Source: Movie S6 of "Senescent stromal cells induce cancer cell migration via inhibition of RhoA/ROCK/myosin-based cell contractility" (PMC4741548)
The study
The authors expose T47D human breast cancer cells, described as normally non-motile, to medium conditioned by senescent human fibroblasts. They examine cell shape, migration, cytoskeleton and traction forces, and use drugs to test the roles of microtubules and of the RhoA/ROCK/myosin II pathway.

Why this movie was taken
It belongs to the experiments with no senescent-cell medium. A typical T47D cell is kept in fresh serum-free medium (FM) with the Rho inhibitor CT04 (2 µg/ml). By the methods, cells were in their test medium for 24 h before filming. Single-panel phase contrast, 10x objective, no fluorescent marker; one frame every 15 min for 36 h, with a clock in hours printed at top left. The field is a small crop; no scale bar is shown.

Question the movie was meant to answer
How do the shape and position of a T47D cell behave over time when Rho is inhibited in fresh medium alone?

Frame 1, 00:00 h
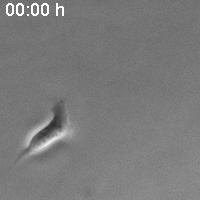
A lone T47D cell, from a luminal breast cancer line that is normally compact and non-motile, has already lost that compact form after about a day in the Rho inhibitor, if the movie is matched correctly. RhoA normally acts through ROCK and formins to drive myosin II contraction and build stress fibres and mature adhesions. That cortical tension keeps a cell rounded, restrains protrusion and retracts trailing ends. CT04, a cell-permeable C3 transferase, ADP-ribosylates RhoA, B and C and so blocks this pathway, while Rac-driven actin assembly and microtubules can still push processes outward. In other cell types, Rho or ROCK inhibition commonly gives long, unretracted tails. The experiment asks whether releasing this brake is enough to change the shape and position of the cell without senescent-cell factors.

The cell is now elongated and bent. Its thick central body, bordered by a bright phase halo, tapers at one end into a thin process and at the other into a broader, flatter extension with little halo, which suggests close spreading on the substrate. This polarity fits low contractility, with the broad end perhaps a leading edge and the thin end a tail. One frame cannot show whether the cell is moving, nor, without an untreated cell, that CT04 caused this shape.

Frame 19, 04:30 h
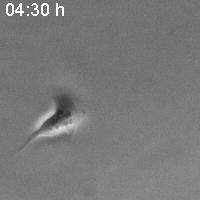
The cell is advancing toward its broad end while its tail stays attached, so protrusion and movement of the body are outrunning rear retraction. The thick body has shifted only a fraction of a cell length, yet the tail tip is almost where it was, and the thin process between them has lengthened. This supports the earlier guess of front and tail. It is what low RhoA-driven contractility would predict, though slow adhesion release could give the same result.

The front is not a steady sheet. Its first extension narrows over the first two hours or so while a second protrusion spreads from the adjacent corner of the body. By 04:30 the original extension has widened into a flat fan, and the corner remains ragged. Competing protrusions like these probably reflect local Rac- and Arp2/3-driven actin assembly, with microtubules perhaps supporting the tail; neither is visible here. The cell is therefore motile over this interval, but an untreated cell is needed to attribute that to CT04.

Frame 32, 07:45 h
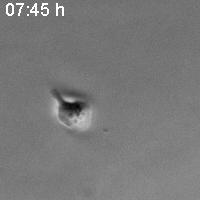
The cell releases and pulls in its tail, becoming compact, so the imbalance between protrusion and rear retraction was temporary. The tail tip creeps inward mainly from about 05:30; a short, straight process remains at 07:30 and is gone by 07:45. This slow shortening followed by rapid loss suggests gradual adhesion weakening, then final release of a process under tension.

The former front also gives way. From 05:45 a bright halo lines its edge, suggesting that the fan is withdrawing or the cell is thickening there, and one corner narrows into a short, blunt process. The opposite side of the body bulges into a rounded lobe. The body meanwhile shifts by about a quarter of the starting cell length, and after 05:30 it moves sideways toward the lobe rather than onward behind the old front. The cell therefore completes a step while changing direction.

Tail retraction means Rho inhibition, if this is the CT04 cell, has not abolished retraction. Residual RhoA activity, myosin activated through MLCK or MRCK, or membrane tension after adhesion turnover could supply the force; the movie cannot distinguish these.

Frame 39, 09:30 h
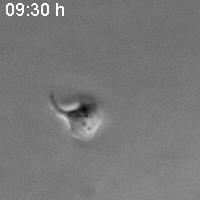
The cell repolarises and turns: the rounded lobe now leads, and the blunt remnant of the former front becomes the new tail. The process tip stays almost fixed while the body shifts away by roughly a third of its width, drawing the process into a longer, thinner, curved tail. The new course lies at roughly a right angle to the first one, so the cell changes direction without retracing its path. The loss of polarity at 07:45 was therefore a pause between two directions.

The lobe widens gradually from about 08:00 and its margin becomes angular by 09:30, consistent with fresh protrusion, probably Rac-driven. Meanwhile the flank between tail and lobe goes from convex to straight, then concave. Such inward curves typically form where the edge is pulled taut between adhesion sites, so the cell probably still carries some tension despite Rho inhibition. Stretching by the advancing lobe could also produce it, without much myosin activity.

The body now lies about half a starting cell length from its origin: the cell travels slowly, with its direction still unsettled.

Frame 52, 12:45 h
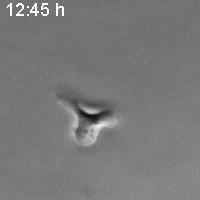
The cell stops advancing on one front and becomes three-armed, so the turn described at 09:30 was brief rather than the start of sustained migration. One shoulder of the leading lobe sharpens by 10:30 and draws out into a pointed process by 11:45, which is thicker and blunter by 12:45. The lobe meanwhile narrows into a rounded knob, as if cytoplasm and membrane were being redistributed into the new arm.

The old tail persists rather than retracting. Its tip stays near the same place. Between about 09:45 and 10:45 a sharp point on the flank beside its base divides that edge into two arcs, probably a short-lived adhesion; around 11:00 the tail-side notch fills in and the process becomes broader and straighter, probably through renewed spreading or flow of cytoplasm into it.

Concave edges now span all three arms, suggesting a body held between separate attachments, with some tension remaining. Weak RhoA-driven contractility could let such rival processes coexist, perhaps with microtubule support, but neither is visible. With the arms pulling in different directions, the body slows and is nearly stationary over the last hour and a half.

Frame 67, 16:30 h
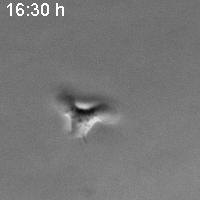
The cell begins to withdraw its former leading lobe while keeping its other two arms, so the three-way stalemate is shifting toward a two-ended shape. The lobe stays rounded until 13:30, then narrows and turns angular on and off. By 15:15 its end is straight-edged and pointed, as if held at discrete adhesions. It shortens by 16:30, and from 15:30 fine strands trail from its corner, probably retraction fibres left where membrane pulls away from sites still attached. This again shows that retraction persists under the presumed CT04 treatment, though its force source remains unknown.

The newer arm thins to a point around 14:30, then broadens into a flatter extension from 15:30, suggesting renewed spreading. The old tail keeps its anchorage and also thickens near its end by 16:30. The concave edge between these arms advances slightly as the lobe withdraws, so the body is probably being drawn between them. The body backs up slightly here, leaving the cell about half a starting cell length from its origin while its processes are remodelled.

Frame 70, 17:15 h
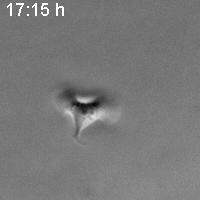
The cell turns its former leading lobe into a tail rather than withdrawing it outright. The lobe's blunt end narrows steadily into a pointed process whose tip stays roughly where it was, while the thick body shifts slightly away. The lobe's sides collapse inward faster than its tip retreats. The edges probably lose adhesions and draw in between the few that remain, which needs some tension despite presumed Rho inhibition.

A fine curved strand extends beyond the tip, but its shape and length change between frames. It may be a retraction fibre or the thin edge of a small membrane veil, so it is only weak evidence of retraction.

Meanwhile one side arm broadens from a taper into a pale, rounded fan, most clearly from 17:00, consistent with renewed flat, probably Rac-driven spreading. Front and tail are being reassigned again, with the body still little more than half a starting cell length from its origin.

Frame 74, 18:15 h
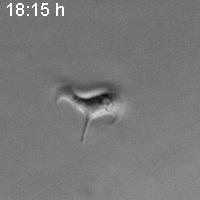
The cell completes the conversion of its former lobe into a tail, and its body now shifts toward the broad side arm. By 17:45 the lobe's remaining cytoplasm has drained into the body, leaving a thin, straight process. Its base then moves toward the body and the fan while the tip drifts only slightly, so the process stays anchored and swings to follow. A straight, narrow tail suggests tension along it, though whether myosin or the moving body supplies the pull is unclear. The curved strand beyond the tip disappears by 17:45.

The thick body lengthens toward the fan, whose outer margin advances only modestly and gains a curved flap beside the tail-side edge by 18:15. Cytoplasm is probably flowing into newly spread, Rac-driven lamella. The opposite arm keeps its attachment, and its tail-side edge draws into a deep concave arc ending in a hook. With two ends still held, the cell lengthens about as much as its body travels, again showing protrusion outpacing release of the rear.

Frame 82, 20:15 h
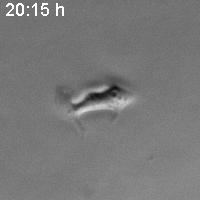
The cell spreads at both ends and becomes a bipolar spindle, so the third arm is now a fading remnant. The hooked arm, which looked like a passive anchor at 18:15, flattens into a pale fan by 19:00, filling the deep arc on its tail side. This rapid spreading probably reflects Rac-driven actin assembly between existing attachments. The opposite fan tapers to a point by 19:30 and reaches farther outward, so the thick body is stretched between two ends.

The tail's base shifts back toward the new fan while its tip stays comparatively fixed, reversing its swing; the process shortens, then becomes thin and faint by 20:00. It is probably emptying of cytoplasm while still partly attached. The flank between tail and flap becomes concave by 20:00, suggesting continued edge tension under presumed Rho inhibition, although stretching between opposing protrusions could do the same. With neither end winning, the cell lengthens without clear net migration.

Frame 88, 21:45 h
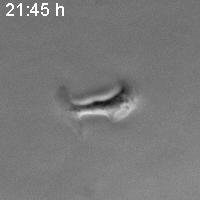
The cell turns both ends of the spindle into broad spread fronts, and its body begins to shift sideways between them. The end that was pointed at 20:15 rounds out by 20:45 and forms a wide, arc-edged fan by 21:15, absorbing the neighbouring flap. Dark granules, probably vesicles or other organelles, lie within it, suggesting cytoplasm has entered the lamella. By 21:45 part of this fan is brighter and uneven, perhaps from ruffling or local thickening. The opposite fan stays pale and flat, and its faint margin extends toward the old tail tip, so the tail is probably being incorporated into that fan rather than simply emptying, as suggested at 20:15.

The flank away from the tail is divided from about 20:45 into two concave arcs meeting at a cusp, sharpest at 21:30, as if the edge were pinned there by an adhesion. By 21:45 the arcs have almost merged into one smooth curve, while the opposite flank advances slightly. Both fit sideways movement of the body under edge tension, despite presumed Rho inhibition. Widely separated, probably Rac-driven fronts still compete, and the body drifts slowly, now more than three quarters of a starting cell length from its origin.

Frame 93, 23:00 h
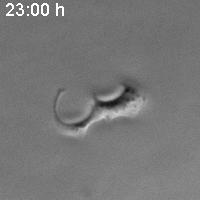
The cell's body moves sideways into the fan it spread near its old tail, leaving its rear edge pinned at a few points. The fan's faint outer margin barely advances, while the thick body fills it by roughly the body's own width, supporting the idea that the old tail was incorporated into that fan. The opposite corner does not follow: its tip stays put and it narrows by 22:15 into a thin, curved process.

The rear flank is smooth at 22:00, but by 22:15 it again forms two concave arcs meeting at a cusp, close to where one stood at 21:30. A return at nearly the same place suggests a persisting adhesion that caught the edge again as the body moved away. The fan-side arc then deepens into a near-circular bay. Round arcs between anchors are typical of edges under tension, so some probably remains despite presumed Rho inhibition; cells on micropatterns form such arcs even without myosin IIA (PMC8391736), so strong contraction is not required. A very thin membrane sheet across the bay cannot be excluded. The other front spreads an uneven, possibly ruffling band along the forward flank by 22:45. Body movement again outpaces rear release, and the cell becomes curved more than displaced.

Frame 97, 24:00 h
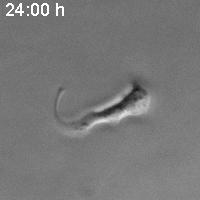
The cell loses the attachment that pinned its rear flank, and the two concave arcs merge into one nearly straight edge. The cusp holds until 23:30, when it is drawn out into a fine point. By 23:45 only a small bump remains, and by 24:00 the flank is smooth. This stretch followed by rapid loss supports the earlier reading of the cusp as an adhesion under load. The bay opens from a near-circle to a shallow curve as the cusp gives way, so its wall was probably a free, taut edge. Elastic recoil could straighten the flank without much myosin activity, so this does not show how complete Rho inhibition is.

The freed body becomes longer and narrower as the front opposite the fan edges outward. The fan-side end turns paler and shows dark granules, consistent with flattening. The thin curved tail keeps its tip in place, so the rear has released only locally. The cell's overall length hardly changes: the main event is a shift of thick cytoplasm away from the fan and toward the front.

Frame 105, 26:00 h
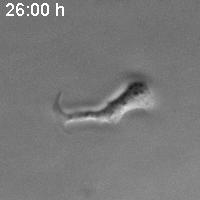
The cell collapses the spread fan at its tail-bearing end into a narrow arm, while the opposite end stays broad. The fan first flattens until it is barely visible around 24:45 to 25:15, and the thicker, granule-bearing cytoplasm ends in a pointed corner at its forward edge. Between 25:15 and 25:45 the fan gives way to a thicker, straight arm running to the tail base. Flattening was therefore followed by withdrawal of the thin sheet, probably as adhesions weakened and cytoplasm was redistributed. The pointed corner is not lost: it shifts tailward as the arm forms and still ends the arm at 26:00, with a faint curved strand beyond it that may be residual membrane on a last attachment.

The tail remains anchored, though it is shorter and thicker at its base, suggesting partial absorption into the arm. The broad end edges outward, and the forward flank becomes concave beside it, ending in a second distinct corner where it meets the arm and bending the body. Lateral retraction again persists under presumed Rho inhibition, through residual contractility or passive membrane tension. The cell is largely reshaped in place.

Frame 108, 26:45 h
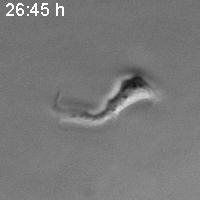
The cell flattens the arm it had just condensed, while its opposite end narrows from a broad front into a wedge with a pointed outer tip. From 26:15 the arm loses the bright halo along its tail-facing edge, and by 26:45 a pale grey zone lies there beside scattered granules. This suggests thinning and renewed spreading toward the tail, probably through Rac-driven lamella, although cytoplasm draining into the body could add to it.

At the other end, the outer margin reaches slightly farther as its sides draw in, consistent with protrusion or a held tip rather than wholesale withdrawal. The corner on the forward flank, distinct at 26:30, is softer at 26:45, but a slight angle remains there, so this does not show that its attachment has let go. The long concave flank beside it fits edge tension between a few anchors under presumed Rho inhibition. The tail thins but keeps its tip fixed. The cell bends into an S, and its body shifts about a tenth of a starting cell length toward the front.

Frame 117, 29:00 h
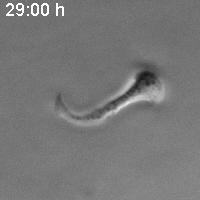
The cell draws itself into one long, smoothly curved spindle, with its thick body shifting toward the broad end while the tail tip stays anchored. The pale zone between arm and tail is still there at 27:00 but gone by 27:30, leaving a concave edge and a small triangular web at the tail. The renewed spreading proposed at 26:45 was therefore brief at best, and the web is probably its remnant, held by the tail's adhesions.

The opposite end rounds from a pointed wedge into a fan, mostly between 27:30 and 28:30, but its margin advances only modestly, consistent with Rac-driven spreading. The tail-facing flank loses its bends as the body shifts, probably stretched between the two held ends; this need not require strong myosin activity.

The forward-flank corner is distinct from 27:00 to 28:15 and smooths by 29:00, probably as its attachment finally lets go. Under presumed Rho inhibition, the body moves at least as far as the front advances, and because the rear does not follow, the cell grows longer.

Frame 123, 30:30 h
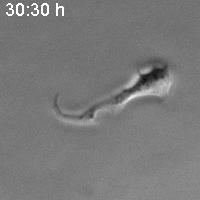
The cell moves its body into the broad front while its anchored rear is drawn into a thinner tail, so protrusion again outpaces rear release. The front's margin and the thick body shift outward by only about a quarter of the front's width. The front also flattens from round to straight-edged, with a sharp corner by 30:15, probably through Rac-driven spreading between lateral adhesions.

Behind the body, a step appears on the outer flank at 29:15 and deepens as the cell narrows into a neck. A granule-bearing knob stays beside it, probably because an adhesion holds the membrane there while cytoplasm drains away. On the opposite flank, a small cusp divides two concave arcs from about 29:45, suggesting a new pinned point under tension.

The triangular web at the tail collapses around 30:00 into a thin curved strand, although its tip barely moves. Some adhesions therefore probably released while the outermost held. Stretching by the advancing front could explain much of this without strong myosin activity under presumed Rho inhibition.

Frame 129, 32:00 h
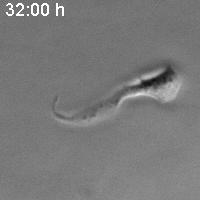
The cell spreads at both ends again: its front keeps edging outward while the narrowed rear flattens into a new sheet instead of retracting. The front and thick body each advance by about a tenth of a starting cell length, and granules appear across the pale front, consistent with organelles entering a Rac-driven lamella. One front corner extends outward, deepening the concave flank behind it.

At the rear, the bay beside the granule-bearing knob becomes shallower from 30:45 and fills mainly between 31:30 and 31:45. By 32:00 the knob has merged into a low-contrast strip with scattered granules, so the draining proposed at 30:30 did not last. Renewed spreading is probable, though cytoplasm flowing back could contribute. The cusp on the body's flank holds its place while the front moves on, which supports its role as an anchor; it still separates two arcs at 32:00, in front of the new strip and distinct from it.

The curved tail tip stays fixed. With the rear anchored and respreading, presumed Rho inhibition again accompanies a slow advance that the rear does not follow, so the cell grows longer.

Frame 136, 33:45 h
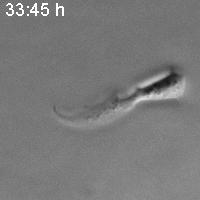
The cell flattens and widens its rear while its front contracts in width, so spreading shifts toward the tail end. The low-contrast rear sheet extends along the flank to the back of the thick body. The cusp on the body's flank, which held through 32:00, is faint at 32:15 and gone by 32:30, leaving one straight edge, so that anchor has probably let go. From 33:30 the sheet also bulges beside the neck, and a concave notch with sharp ends separates it from the thick body. This probably reflects fresh Rac-driven protrusion plus inflow of cytoplasm, with the notch edge under tension.

The front's outer margin advances only slightly. Its projecting corner is drawn in toward the body's axis, and the deep flank curve straightens by 33:30, consistent with adhesion turnover and lateral retraction.

The long-fixed tail tip fades at 33:30 and is shorter by 33:45, perhaps detaching at last or thinning below visibility. Under presumed Rho inhibition, the cell is again splitting its cytoplasm between two ends joined by a neck, and its advance slows over this interval.

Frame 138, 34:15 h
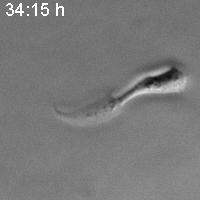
The cell lengthens the neck between its two ends, and the nearest part of the rear sheet narrows into it, so the rear spreading seen at 33:45 has partly reversed. The step on the body side of the notch, still visible at 34:00, becomes a smooth slope at 34:15, probably as cytoplasm is redistributed along the neck; one frame is too little to say that an attachment let go. The notch's rear corner stays ragged and shifts slightly tailward, suggesting a few adhesions still hold there. The neck is now straight with a bright halo on both sides, consistent with a narrower, thicker strand under tension. Stretching between the two ends could produce this without strong myosin activity under presumed Rho inhibition.

The front's outer margin barely advances, while its lower flank draws in and its corner rounds, continuing the lateral narrowing. The curved tail tip is fainter but in nearly the same place, so thinning now looks likelier than the detachment suggested at 33:45.

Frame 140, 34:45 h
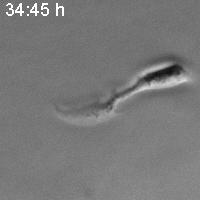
The cell extends its neck into the rear sheet, so the reversal of rear spreading noted at 34:15 continues. The sheet's body-facing end narrows on the outer flank, where a smooth join at 34:15 becomes an angular step by 34:45. A pale, pointed remnant beside this step is probably thin membrane still held by adhesions as the thicker cytoplasm draws away. On the opposite flank, a faint spur stays near the old notch, again suggesting uneven release. The rest of the sheet remains flat, and the faint tail tip barely moves.

The front edges outward only slightly while its lower flank draws in, leaving one corner pointed. Lateral retraction therefore continues alongside modest, probably Rac-driven protrusion. The shoulder between body and neck is distinct again by 34:30, so the smooth slope at 34:15 was brief.

Under presumed Rho inhibition, the rear remains anchored, so any advance of the front draws the cell out; residual contractility or passive tension could narrow it.

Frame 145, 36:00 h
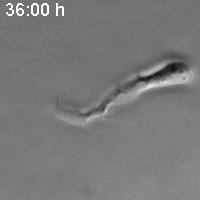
The cell respreads its neck while the rear sheet collapses into a narrow strand, so cytoplasm is again being redistributed along an anchored cell. From 35:00 to 35:30 the neck widens and loses contrast, and by 36:00 a pale bulge with dark granules at its edge lines its outer flank. This suggests fresh, probably Rac-driven lamella plus inflow from the rear. Meanwhile the sheet's narrowing moves tailward, fastest after 35:30, and leaves two ragged steps where adhesions probably release unevenly.

A small cusp persists on the opposite flank from 35:30, suggesting a new pinned point. The front's pointed corner rounds as its margin edges outward. The tail's hooked end is clearer again, further weakening the detachment suggested at 33:45.

The film ends with an elongated cell that kept changing shape and polarity under presumed Rho inhibition. Its body has travelled slowly but clearly, about one and a half starting cell lengths from its origin, although the tail tip has not followed. With no untreated cell in the same field, this film alone cannot show how much of that CT04 caused.

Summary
A migrating cell must balance Rac-driven protrusion, adhesion and rear release; RhoA normally supports contraction and retraction. In this lone, presumably CT04-treated T47D cell, that balance kept shifting. The cell advanced with a lagging tail until about 05:30, lost the tail by 07:45 while its body moved on, then turned through roughly a right angle. By 12:45 it had three rival arms and stalled, and by 17:15 its former leading lobe was becoming a tail. It spread into a bipolar spindle by 20:15 and curved around taut, concave edges at 23:00. After 24:00 one end kept edging outward while the opposite tip stayed anchored. The neck and rear repeatedly flattened and narrowed through 36:00.

Movement was slow but directed: the body finished about one and a half starting cell lengths from its origin, the original site was empty, and the cell was nearly twice as long. The body had covered roughly half a starting length by 16:30 and almost one by 24:00; in the last third the advance was mainly stretching from a held rear.

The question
Largely answered for this one cell. With Rho presumably inhibited in fresh medium alone, it stays elongated or multi-armed for most of the film, remodels continually and moves slowly. It is bent and tapered at 00:00, briefly compact at 07:45, multi-armed at 16:30, and long and thin at 30:30 and 36:00. The cell is neither compact nor stationary.

The companion film that should be fresh medium alone, matched by file order, shows a T47D cell that stays round for 36 h, its centre never moving more than about 6% of its own diameter; round, almost stationary cells also fill the paper's wide-field film matched to fresh medium. The contrast supports an effect of Rho inhibition on both shape and position. The cell in the film matched to senescent medium plus CT04 is also elongated, tailed and mobile. These are single cells and one field, with no filming before treatment and no measure of Rho activity, and the treatments are matched rather than certain, so cause is suggested, not proved.

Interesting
1. One small region of substrate stays occupied from 07:45 to 36:00. The corner left by the first front becomes a tail, an arm, a hook, a fan and finally the thin tail from which the cell stretches, its end always within about an eighth to a seventh of a starting cell length. Low Rho activity may slow adhesion turnover or leave too little pulling force; macrophages lacking RhoA and RhoB retract tails poorly (PMC4848558). Yet the first tail did retract. Persistent location: confident; a single continuous adhesion and its cause: uncertain. Paxillin imaging with traction microscopy, with and without CT04, could separate these.

2. Edges form smooth arcs between pinned points. One cusp fades and returns at nearly the same place between 21:30 and 22:15, then stretches and releases by 24:00. Tension probably persists despite presumed Rho inhibition, from residual Rho, other myosin kinases, or passive stretch; patterned cells lacking myosin IIA still form such arcs (PMC8391736). Moderately sure of tension, unsure of source. Laser-cut edges and measure recoil with blebbistatin or MRCK inhibitors; check RhoA-GTP.

3. Front and tail are reassigned repeatedly before about 20:00, and the body backs up slightly between about 13:00 and 16:00; after 24:00 one outward direction dominates. Polarity may have stabilised through microtubules or the long tail, or CT04 activity may have drifted. The switch is visible, its cause speculative. Track many cells with Rac and RhoA biosensors, and perturb microtubules late.

